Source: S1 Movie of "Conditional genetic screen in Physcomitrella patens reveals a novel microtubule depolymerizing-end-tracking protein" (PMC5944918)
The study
The authors screen the moss Physcomitrella patens for temperature-sensitive mutants with impaired growth, identify the gene altered in one of them (CLoG1, a gene of previously unknown function), and study what its protein does in living cells.

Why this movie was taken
It is part of the first description of where the CLoG1 protein is found inside the cell. It shows a living apical caulonemal cell (the end cell of a moss filament) from a stable line in the wild-type background. Green is CLoG1 fused at its C-terminus to mEGFP, expressed from a constitutive promoter; red is mCherry-labelled alpha-tubulin, which reports microtubules. It is a single merged two-colour panel, filmed by laser scanning confocal microscopy; whether the optical section is cortical or medial is not stated for this movie. The printed clock runs from 00:00 to 04:49 min:sec over 224 frames, about 1.3 s per frame. Scale bar 5 µm.

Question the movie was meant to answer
Where is CLoG1-mEGFP in an apical cell relative to the tubulin signal, and how do the two signals change over time?

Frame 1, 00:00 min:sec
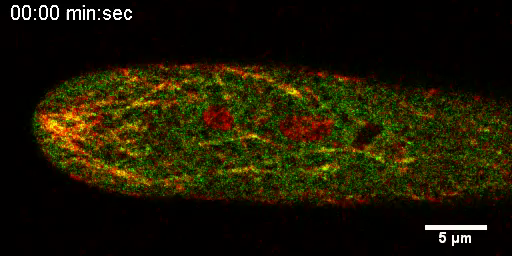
The apical caulonemal cell extends its filament by tip growth, adding membrane and wall at the dome. In moss, other work shows that microtubules run along the cell with many plus ends toward the tip, converging near the apex, where with actin they keep growth pointed in one direction. The microtubules constantly grow and shrink, so a protein that binds them can decorate the lattice, follow one kind of end, or exchange with a soluble pool. The movie tests which of these fits CLoG1-mEGFP, by following it against mCherry-tubulin.

At this moment the cell is polarised and in interphase: tubulin is concentrated in a focus just behind the apex, bundles sweep back from it along the flanks, and there is no spindle or phragmoplast. CLoG1 fills the cytoplasm as a grainy pool, and it is also enriched in the apical focus and along several bundles farther back, in short stretches rather than evenly. Constitutive expression may enlarge the soluble pool. The two compact bodies in the tubulin channel that lack CLoG1 are probably chloroplasts, seen by autofluorescence; the dark gap behind them is perhaps a vacuole. One frame cannot show whether the CLoG1-rich stretches mark growing ends, shrinking ends or bundles.

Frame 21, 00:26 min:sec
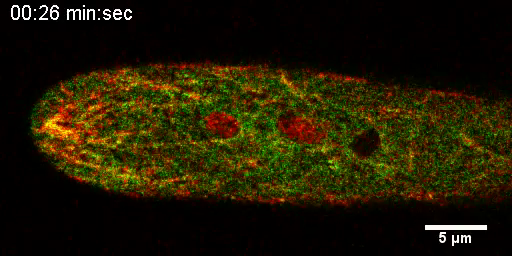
The apical microtubule array remodels within seconds while keeping its polarity, and CLoG1 remodels with it. The broad focus at the apex tightens into a compact wedge by about 13 to 16 s, then loosens into splayed strands by 26 s, still anchored at the same site. Microtubules probably keep growing into this focus, bundling and shrinking back, so it persists while its members change. CLoG1 stays enriched there and peaks about 1.7 µm behind the cell edge, whereas tubulin reaches up to about 0.6 µm farther toward the tip. Plus ends in this zone point toward the tip (PMC8298521), so the foremost ends probably carry little CLoG1; dense overlap behind them could alone explain the peak.

Farther back, the bundles below the chloroplasts break up or leave the optical section within about 10 s, and oblique ones appear briefly by 3 s. CLoG1 appears and disappears with these tubulin tracks, leaving no bright remnant, which favours reversible microtubule association over a fixed scaffold. I cannot follow a CLoG1 spot riding one end, so end tracking remains open. Any tip advance is too small to separate from drift.

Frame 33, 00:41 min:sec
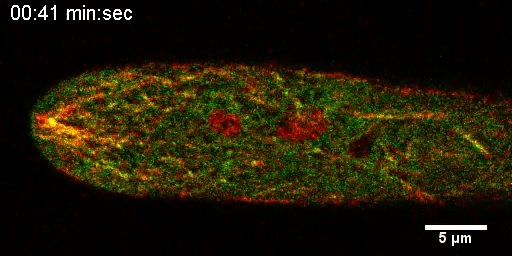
The apical microtubules regather at the same site, and CLoG1 concentrates where they meet. The splayed strands of 26 s consolidate into a V by about 31 to 36 s, one arm thicker, probably through renewed convergence and bundling. By 41 s CLoG1 peaks at the vertex, while tubulin reaching about 0.6 µm farther toward the tip carries much less. CLoG1 is again strongest at the convergence point rather than on the foremost tubulin, which argues against simple marking of the most advanced ends, though ends could still cluster at the vertex.

Behind the chloroplasts, a longitudinal track emerges from about 28 s and strengthens along most of its length, about 7 µm by 41 s, with both proteins on it. An oblique track farther back shows its longest stretch near 31 s, then a shorter one still rich in CLoG1. Lattice or bundle binding fits both better than an end-only label, although tracks entering or leaving focus could contribute.

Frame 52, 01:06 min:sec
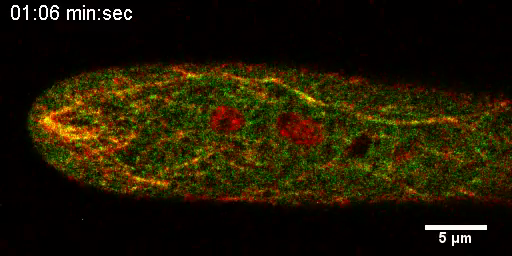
The cell extends its microtubule array along both flanks while keeping the apical focus, and CLoG1 occupies the new tracks along most of their length. Behind the chloroplasts, the short longitudinal track gains an oblique segment toward the tip by 49 s. By 66 s a nearly continuous, bent path over 20 µm long runs past the chloroplasts to the apical shoulder, too long for one end and probably several overlapping microtubules. Bundling or focus could explain its patchy intensity. This strengthens the case for lattice or bundle binding.

On the opposite flank, a track about 4 µm long forms by 49 to 54 s and persists, its rear end nearly fixed, so CLoG1 stays on microtubules without visible elongation. Nearer the cell's rear, the older oblique track shortens to a stub about 1 µm long by 54 to 57 s, richer in CLoG1 than in tubulin, and is gone by about 62 s. That is what CLoG1 gathering on a shrinking microtubule would look like, as it does at shrinking ends in this study's cortical movies, but I cannot follow the end itself, and focus may contribute.

At the apex the arms open around a gap, with CLoG1 still at the vertex. Tubulin still begins about 0.5 µm closer to the cell edge, so this offset lasts, in keeping with foremost ends that carry little CLoG1.

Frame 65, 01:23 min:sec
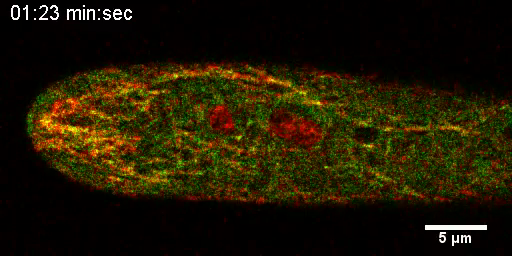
The apical focus goes through another cycle of gathering and loosening, and CLoG1 follows it. The microtubule arms stay parted around a gap while their vertex tightens into a compact spot by 75 to 78 s, where CLoG1 and tubulin peak together. By 83 s the spot dims and the arms fray; one forward patch is tubulin-rich with relatively little CLoG1. Probably CLoG1 accumulates where microtubules converge and disperses as the overlap loosens, but clustered ends remain possible.

On the flank beside the chloroplasts, the microtubule path joins into a smooth arch by 75 s, linked with the track behind it, then separates from it by 83 s. That rear track shifts inward by under 1 µm with CLoG1 still along it, so the protein stays on a moving microtubule or bundle. On the opposite flank, the track I described as persistent frays and weakens in both signals after about 75 s. The foremost chloroplast's profile also shrinks, so a change in focal level may contribute to some losses.

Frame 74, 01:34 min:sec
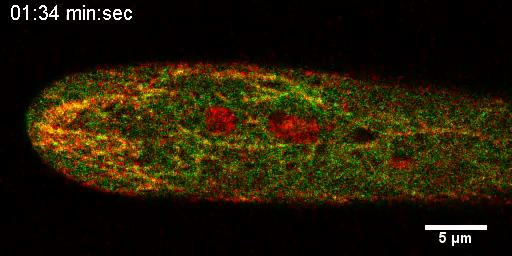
The microtubules on the chloroplast flank switch from one arch to a branched path, and CLoG1 occupies both branches. An inner strand appears beside the arch by 85 to 87 s, and by 88 s the arch rejoins the track behind it, so the separation I noted at 83 s was brief. The strands then form a fork beside the larger chloroplast. At 94 s the junction is rich in CLoG1 with comparatively little tubulin, perhaps because CLoG1 prefers overlaps, though one noisy frame is weak evidence.

At the apex the compact vertex does not re-form. Instead, one arm consolidates by 93 to 94 s into a bundle about 4 µm long, with CLoG1 along it, which again favours lattice or bundle binding. A thin CLoG1 arc, faint since the start, now stands out along the apical cortex, about 40% brighter than the cytoplasm just behind it. No tubulin line matches it and the shoulders lack it, so CLoG1 may also have a cortical or vesicle-associated pool at the growth site, though without a free-mEGFP control its specificity is uncertain.

The oblique rear track goes by 91 s with its CLoG1. Beneath the chloroplasts, short segments visible from about 86 s link into a thin track by 94 s, too fast for ordinary polymerisation, so they probably aligned or entered focus. A third CLoG1-poor body, likely a chloroplast, also brightens again from about 91 s after dimming.

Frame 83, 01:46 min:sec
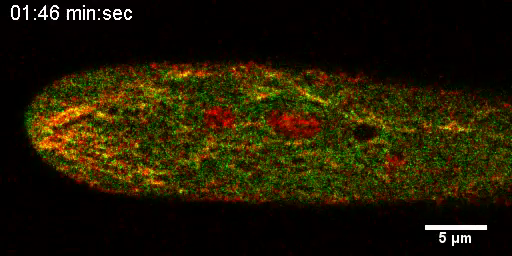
The apical array becomes lopsided: one arm compacts while the other disperses. The arm nearer the chloroplast flank frays at 96 s and regathers from 98 s. By 106 s it is a narrow, straight bundle about 4 µm long, while the opposite arm loses its distinct strands. Microtubules probably zip together on one side and shrink, or leave focus, on the other. CLoG1 lies along the compact bundle, but tubulin dominates there, so bundling alone does not enrich CLoG1 in proportion. A CLoG1-rich spot at the vertex at 101 s is gone a second later, too brief to show end binding.

On the chloroplast flank, the path lengthens toward the probable vacuole by about 98 to 101 s, then breaks into shorter segments carrying both proteins. The CLoG1-rich junction I noted at 94 s does not persist, weakening the overlap-preference idea. The thin track beneath the chloroplasts stays clear until about 104 s and dims by 106 s. A faint crosswise strand ahead of them is present from about 96 to 104 s, then fades in both signals, again consistent with reversible CLoG1 association, though focus may contribute.

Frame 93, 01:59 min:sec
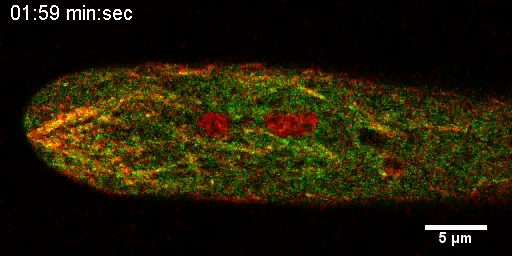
The apical microtubules draw into one dominant bundle that now reaches the tip cortex. The compact arm grows from about 4 to 6 µm, with a fainter arch continuing back along the chloroplast flank from about 115 s, while the opposite arm stays loose and frayed. Microtubules probably extend or slide into the bundle. CLoG1 lies along its length, though tubulin still dominates, and by 119 s its foremost end carries no distinct CLoG1 cap.

On the chloroplast flank, separate segments line up at 110 s into a straight path about 10 µm long running past the larger chloroplast to the probable vacuole. The link across the middle is gone by 113 s, so alignment or focus explains it better than polymerisation. CLoG1 remains on the surviving segment as it shortens, while the inner fork strand disappears by 119 s.

Beneath the chloroplasts, a long, patchy track carrying both proteins becomes clear at 113 s, dims, then sharpens again by 119 s. Its return suggests that its earlier fading may have been partly focus, not complete disassembly.

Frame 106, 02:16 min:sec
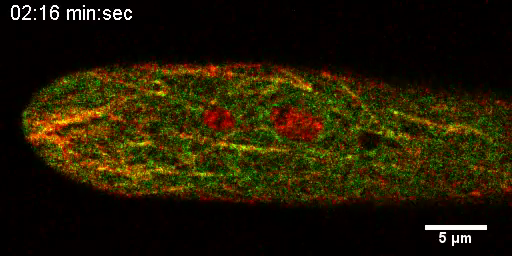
The apical microtubules hold their dominant bundle rather than cycling through gathering and loosening again. It stays about 6 µm long, and its foot meets the tip cortex about 1 µm to the opposite-flank side of the apex, while by 131 to 136 s a short second arm gathers there and the arch running back toward the chloroplast flank breaks up. Microtubules are probably converging again at this contact. CLoG1 remains along the bundle, but tubulin outweighs it more than on tracks farther back. The foot carries no distinct CLoG1 cap, although the CLoG1 arc still lines the apical cortex beside it.

Beneath the chloroplasts, a track about 5 to 6 µm long sharpens by 124 s and persists with CLoG1 along its length. An oblique track behind it is clear at 131 to 133 s and largely lost by 136 s, in both signals. Near the opposite flank, a patchy longitudinal track lengthens from 131 s, again carrying both.

Behind the probable vacuole, a segment about 4 µm long at 126 s becomes a line of 8 to 9 µm within two seconds, breaks up briefly at 131 s and is continuous by 133 s, too fast for polymerisation. Microtubules probably aligned or entered focus, as the larger chloroplast's tilt and the third body's loss also suggest movement relative to the focal plane.

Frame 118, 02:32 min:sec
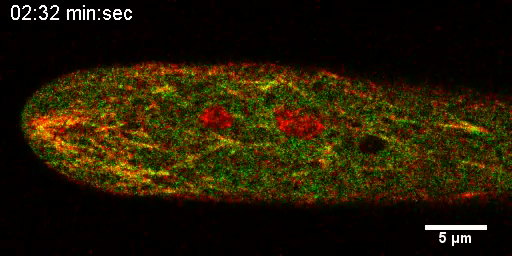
The apical microtubules give up the single dominant bundle and rebalance into two arms around the same cortical anchor. The bundle first links with the strand toward the chloroplast flank, reaching roughly 9 µm by 139 to 144 s. It then shortens and frays, while the opposite arm gathers from 146 s into a patchy set of strands along its flank. Microtubules are probably redistributing between bundles as some shrink and others converge. CLoG1 follows both arms, but tubulin outweighs it near the anchor, whereas CLoG1 is relatively richer farther back.

Beneath the chloroplasts, the straight track gains an oblique forward segment by 141 s, making a bent path that is faint by 152 s. A long strand from the chloroplast flank past the probable vacuole is also lost by 152 s, in both signals.

Farther back, the line of about 8 µm loses its tip-facing part, leaving roughly 4 µm with CLoG1 concentrated toward the rear. No CLoG1 cap marks the receding side, so shrinkage or focal change fits, but shrinking-end tracking gains no support.

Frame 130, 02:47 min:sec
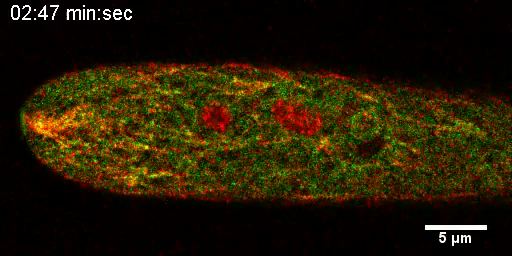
The cell gathers its apical microtubules back into a single focus, so the two-arm state was short-lived. The opposite arm loses its link to the anchor by about 157 s, while the remaining tubulin packs into a wedge by 159 s. Microtubules are probably zipping together on one side while others shrink or leave focus. At 162 to 165 s CLoG1 and tubulin peak together at the vertex; by 167 s the wedge opens toward the chloroplast flank into an arm about 4 µm long. CLoG1 enrichment thus recurs at convergence, but high microtubule density or clustered ends could each produce it.

Along the opposite flank, a CLoG1-rich track about 2 to 3 µm long outlasts the lost arm, so these microtubules do not depend on a visible connection to the focus. Near the cell's rear, tracks briefly become two converging strands at 162 s, then turn diffuse in both signals. A faint CLoG1 ring beside the probable vacuole at 167 s may outline an organelle, but one frame cannot establish binding.

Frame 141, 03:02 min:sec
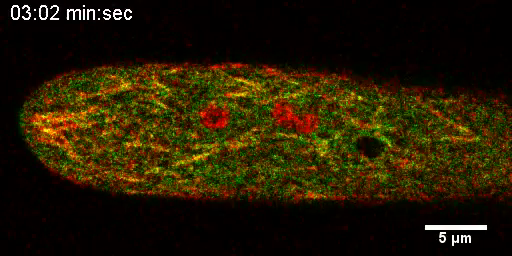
The apical focus loosens again into separate arms, in another turn of its gather-and-splay cycle. CLoG1 and tubulin peak together at the vertex at 170 s. The wedge then frays into a fan by 176 to 179 s, and by 182 s an arm about 3 to 4 µm long runs toward the opposite flank, with the other arm still present. The front of the array also withdraws, from about 1.0 to 1.5 µm behind the cell edge, leaving almost no tubulin at the apical cortex, so convergence does not need visible cortical contact. Microtubules are probably unzipping and shrinking back from the front. As the vertex opens, its CLoG1 peak fades and tubulin dominates the strands, while the thin CLoG1 arc at the apical cortex stays, about 50% brighter than the cytoplasm behind it, so it does not depend on the nearby microtubules.

Beneath the chloroplasts, a curved track about 6 to 7 µm long appears by 172 s, too quickly for one growing microtubule, so it probably aligned or entered focus. It dims, then straightens by 182 s, with CLoG1 along its length rather than at one end. Near the cell's rear, an oblique track from 170 s is joined by a second strand, both carrying CLoG1. The CLoG1 ring noted at 167 s does not persist, so I give it little weight.

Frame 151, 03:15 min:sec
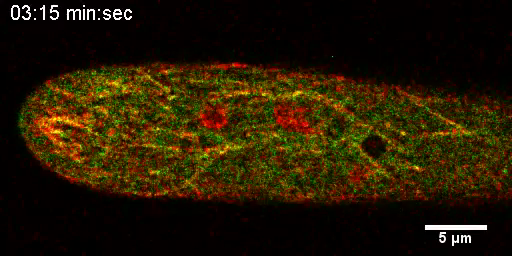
The cell pulls its splayed apical microtubules back into a short tuft, and CLoG1 again brightens as they gather. The arm toward the opposite flank fades by about 185 s, several strands about 3 to 4 µm long pack near the vertex by 188 to 191 s with strong CLoG1, and by 195 s they form a frayed claw where tubulin dominates. The tuft begins about 1.5 µm behind the cell edge, without visible contact with the tip cortex. The strand along the chloroplast flank, disconnected from the focus, disperses after 191 s. Microtubules are probably shrinking and re-bundling around a convergence site that now sits inside the cytoplasm.

Near the rear, two strands keep meeting at nearly the same point throughout, the oblique one reaching about 5 to 6 µm. CLoG1 lies along both, so it can also stay on relatively stable microtubules.

An arch over 10 µm long becomes clear past the chloroplasts between 192 and 195 s, and a thin longitudinal track replaces the oblique one beneath them. Both carry CLoG1. The arch appears too quickly for polymerisation, so alignment or focus is likelier; a CLoG1-poor body emerging below the probable vacuole also suggests focal change.

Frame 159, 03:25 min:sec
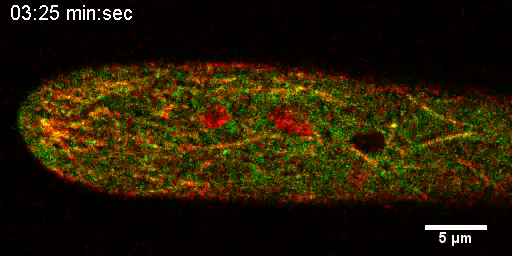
The cell regathers its claw-like apical tuft into a tight convergence by about 200 s, then lets it fray into a compact patch by 205 s. Tubulin outweighs CLoG1 even at the tightest point, so convergence does not always raise CLoG1 in proportion, which qualifies my earlier link between them.

On the shoulder nearer the chloroplast flank, strands join by 200 to 201 s into a wavy path about 8 to 9 µm long, which breaks up by 205 s. CLoG1 lies along it. Assembly within seconds suggests microtubules aligning, bundling or entering focus. The arch past the chloroplasts fragments too, while the track beneath them briefly forks at 201 to 204 s.

Near the rear, the two strands keep their meeting point as the lower one lengthens from roughly 3 to 4 to 5 µm and tilts. A third, oblique strand persists from about 198 s. CLoG1 runs along the pair without a distinct end cap, again favouring lattice binding. The probable vacuole's profile widens, through reshaping or focal change.

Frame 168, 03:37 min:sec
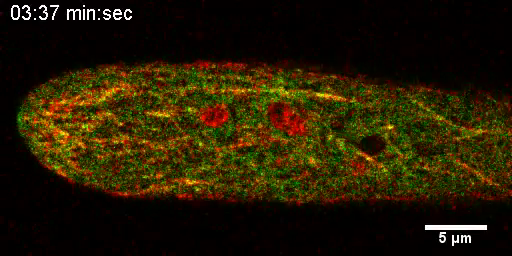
The cell trades its compact apical patch for an open two-arm array, then shifts toward the chloroplast flank. The patch stretches into a bundle angled toward the opposite flank by 210 to 213 s, forming a V with the shoulder arm. That bundle then frays, while the shoulder arm persists at about 6 to 7 µm. Some microtubules are probably shrinking as others bundle or slide. CLoG1 lies along both arms, but tubulin again dominates near the tip.

Past the chloroplasts, segments join into a smooth track about 12 µm long by 215 s, then part by 217 s; alignment or focus explains this better than polymerisation. CLoG1 covers most of the track. A short CLoG1-rich track ahead of the foremost chloroplast persists from 208 s, about 2 µm long and nearly stationary, so enrichment needs neither the apical focus nor visible elongation.

Near the rear, the lower strand of the meeting pair fades by 213 s in both signals, through shrinkage or loss of focus. The upper and third strands remain, with no clear CLoG1 end cap.

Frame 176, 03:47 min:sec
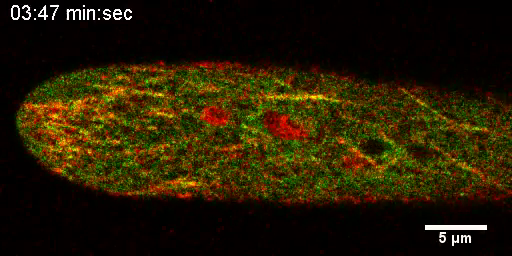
The cell loosens its two-arm apical array into a broad, tubulin-rich convergence, and by 227 s a short bundle again reaches the tip cortex. It touches about 1.4 µm to the chloroplast-flank side of the apex, whereas the bundle of about 120 to 145 s touched the other side, so the contact point is not a fixed anchor. The shoulder arm stays continuous to about 222 s, then breaks into short, roughly parallel strands carrying both proteins. Microtubules there are probably separating, with some shrinking, while others regather at the apex. Tubulin again outweighs CLoG1 at the convergence.

Past the chloroplasts, the microtubule track rejoins to about 12 µm at 218 s, then loses its tip-facing part by 221 s. About 6 µm remains, straight and nearly stationary beside the larger chloroplast, with CLoG1 along its length and no bright cap where it was cut back. Such stable coverage supports lattice or bundle binding, but does not exclude a second, brief association with shrinking ends.

Near the rear, the upper oblique strand becomes a continuous line of about 7 to 8 µm, the third reaches farther toward the tip, and the lower strand of the meeting pair shows again at 219 to 224 s in nearly the same place. All carry CLoG1, but a second dark body, perhaps another vacuole, emerges beside them, so focus may explain these gains.

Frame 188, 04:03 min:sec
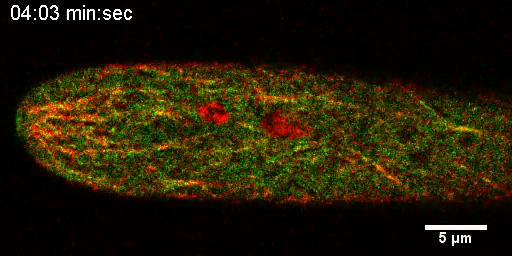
The cell resolves its broad apical patch into a fan of separate microtubule strands that still converge just behind the tip. The short bundle at the tip cortex lasts until about 237 s, then by 243 s several distinct strands spread from that site. The longest runs patchily back past the foremost chloroplast. Microtubules are probably unbundling and realigning lengthwise. CLoG1 lies along the strands, but tubulin dominates near their meeting point, without a distinct CLoG1 cap.

The track beside the larger chloroplast holds its position but turns faint and patchy in both signals. On the opposite flank, a track about 3 µm long stays nearly stationary with CLoG1 along it, again favouring lattice or bundle binding.

Near the rear, the upper oblique strand loses contrast toward the tip while its rear segment stays rich in CLoG1. Another oblique track lengthens to about 6 µm by 235 s and becomes relatively tubulin-rich by 243 s. The probable vacuoles and third chloroplast-like body also fade, so focal change may contribute.

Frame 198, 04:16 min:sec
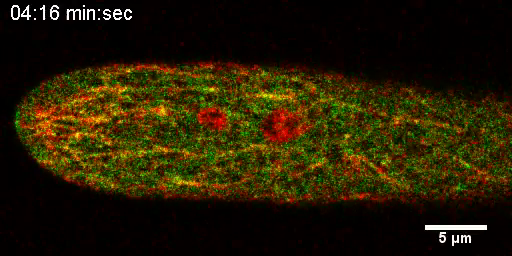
The cell keeps its apical microtubules as a splayed fan on the same convergence site, while tracks behind it turn over at different rates. The shoulder arm straightens into a line about 6 to 7 µm long by 247 s, then breaks into patches by 252 s; by 256 s several strands again narrow toward the tip. Microtubules are probably bundling and separating without losing their shared convergence. CLoG1 lies along the strands, but tubulin still dominates near it.

The track beside the larger chloroplast, which I described as fading, regains contrast and is rich in CLoG1 along about 3 µm at 252 to 253 s without moving, so its dimming was not lasting loss. The opposite-flank track and a short CLoG1-rich patch ahead of the foremost chloroplast also hold position, again favouring lattice or bundle binding.

Near the rear, the upper oblique strand loses its tip-facing part, leaving a CLoG1-rich segment about 2 µm long by 248 s that then fades in both signals. CLoG1 held on a shrinking microtubule, or a change of focus, could explain this. The tubulin-rich oblique track persists, and the third strand behind it, dim from about 235 s, sharpens again from 245 s with CLoG1 along it, which suggests focus rather than new assembly.

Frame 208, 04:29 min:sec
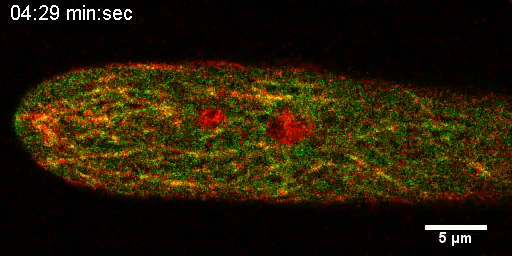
The cell collapses the narrow end of its apical fan into a compact patch just behind the tip, while the strands behind it separate. The convergence loosens into a hooked outline by 265 to 266 s, and by 269 s the patch is about 2 to 3 µm long and lies across the growth axis. Microtubule ends are probably bending or bundling there as other microtubules shrink. Tubulin again outweighs CLoG1, so dense gathering alone does not recruit CLoG1 in proportion.

Beside the larger chloroplast, the track keeps its CLoG1-rich core in place. A thinner forward part nearly links it to the patch ahead by 262 s, and by 269 s this part is relatively tubulin-rich, without a CLoG1 cap. CLoG1 thus seems to favour the stable segment, perhaps a bundle, over newly visible microtubules.

The opposite-flank track also holds position with its CLoG1. The oblique rear tracks persist but flicker in both signals; the rearmost is a short segment by 269 s, through shrinkage or focus.

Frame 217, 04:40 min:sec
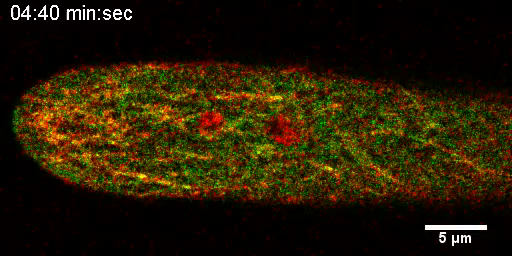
The cell reopens its compact apical patch into strands around a gap, then lets them blur together by 280 s. By 276 s one strand runs from the convergence toward the opposite flank and lines up with the track there, forming a patchy path too long for one microtubule; the link is lost by 280 s. Microtubules are probably splaying and realigning around a convergence whose densest part lies about 3 µm behind the cell edge, without visible tubulin contact at the apical cortex. CLoG1 lies along them, but tubulin still dominates near the tip.

The track beside the larger chloroplast reaches about 11 µm at 273 to 275 s, then loses its outer parts, leaving the CLoG1-rich core in place. This supports preferential CLoG1 occupancy of a stable segment, probably a bundle.

Near the rear, the rearmost short segment lengthens toward the tip from about 2 to 5 or 6 µm by 278 s. That is faster than ordinary polymerisation, so sliding or focus is likelier; the larger chloroplast's profile also shrinks at 280 s. CLoG1 runs along this strand without an end cap.

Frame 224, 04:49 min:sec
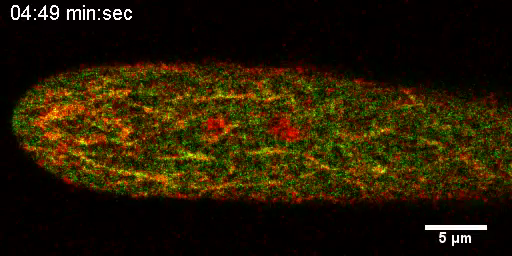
The cell reopens its blurred apical convergence into two arms around an elongated gap, ending the movie with its microtubules still converging behind the tip, but more loosely than at the start. The arm nearer the chloroplast flank thickens from about 286 s to roughly 4 µm, while a curved strand closes the rear of the gap, probably through renewed splaying and bundling. Tubulin still dominates there. Ahead of it, the CLoG1 arc lines the apical cortex without a matching tubulin line, about 40% brighter than the cytoplasm behind it. On the opposite flank, the track gains a patchy forward part by 287 s and keeps CLoG1 along it.

Beneath the chloroplasts, two short tracks sharpen by 283 to 286 s and persist, rich in CLoG1 along about 3 µm each. The track beside the larger chloroplast holds position, but its CLoG1-rich core becomes less distinct. Near the rear, an oblique track clear at 282 s largely fades in both signals, through shrinkage or focus.

Over nearly five minutes, CLoG1 combines a cytoplasmic pool and an apical cortical arc with reversible, uneven microtubule decoration. The apical focus loses about 40% of its tubulin contrast and 30% of its CLoG1 contrast over the cytoplasm, through wider splaying or a change in focal level. Consistent end tracking was not resolved, though noise and focus could hide brief end binding.

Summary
This apical cell grows at its tip behind a microtubule array that keeps its polarity while its parts turn over. The tip advanced about 1.7 µm between 00:00 and 04:49 while the tapered flanks farther back stayed in place, so this is growth rather than drift, at roughly 0.35 µm/min. Tubulin kept converging behind the advancing apex, alternating between compact (about 00:13, 01:15, 02:45, 03:20) and splayed (00:26, 03:02, 04:03). Microtubules were probably converging, bundling, separating and shrinking there. A single bundle dominated from about 01:46 to 02:16. Contact with the tip cortex was neither continuous nor fixed: it lay on one side of the apex near 02:00 to 02:25, was almost absent from about 02:55 to 03:40, and returned on the other side near 03:50. The focus also lost about 40% of its tubulin contrast, through wider splaying or focal change.

CLoG1 stayed in the cytoplasm throughout and also lay on microtubule tracks, appearing and fading with them and leaving no lasting residue. Relative to tubulin it was sparser on apical strands than on tracks farther back, most clearly after about 01:25. A thin CLoG1 arc also lined the apical cortex, faint at first and clear from about 01:25, without a matching tubulin line. Some tracks changed too fast for polymerisation, so alignment or focus probably contributed.

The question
The movie answers this partly. CLoG1-mEGFP is clearly cytoplasmic and overlaps tubulin at the apical convergence and along tracks farther back, best seen at 00:00, 02:47 and 03:47. The two signals rearrange together within seconds, so the association is dynamic. They are not identical: up to about 01:20 tubulin reached roughly 0.5 µm closer to the tip than CLoG1, so the foremost, probably plus, ends carried little of it, and tubulin dominates the apex at 04:49.

The movie alone does not settle the mode of binding. Coverage along several micrometres shows lattice or bundle association, which does not exclude end binding. In this study's cortical movies, where single microtubules are resolved, CLoG1 spots lie along microtubules and brighten at shrinking ends. Here the rear track that shortened to a CLoG1-rich stub at 00:54 to 00:57 fits that, but crowding, noise and focus prevent following an end, and no cap showed when another track shortened around 03:41.

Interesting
1. The CLoG1 arc at the apical cortex is about 20 to 50% brighter than the cytoplasm just behind it and absent from the shoulders. It may be a membrane- or vesicle-associated pool at the growth site, or a general feature of the apical cytoplasm or wall. Confidence is high that the signal is there, low for its cause. Image free mEGFP, unlabelled cells and a membrane marker, and test whether oryzalin removes it.

2. CLoG1 is relatively sparse on apical tubulin, especially its foremost part, and richer on rear tracks. It may avoid growing ends and prefer older lattice, bundles or shrinking microtubules. Confidence is moderate, because tubulin density and depth differ between the sites. Measure ratios in separate channels with an EB1 end marker, and use TIRF or oblique illumination with kymographs and FRAP to ask whether segments that hold position, as beside the larger chloroplast around 04:12, are stable bundles.

3. Convergence persisted behind the advancing tip despite repeated loosening and a shifting or missing cortical contact, so its position may not need a fixed set of microtubules or a fixed anchor. Confidence is moderate for persistence, low for mechanism. Image actin and microtubules together, track tip position, and compare CLoG1 mutants with acute oryzalin or latrunculin treatment.

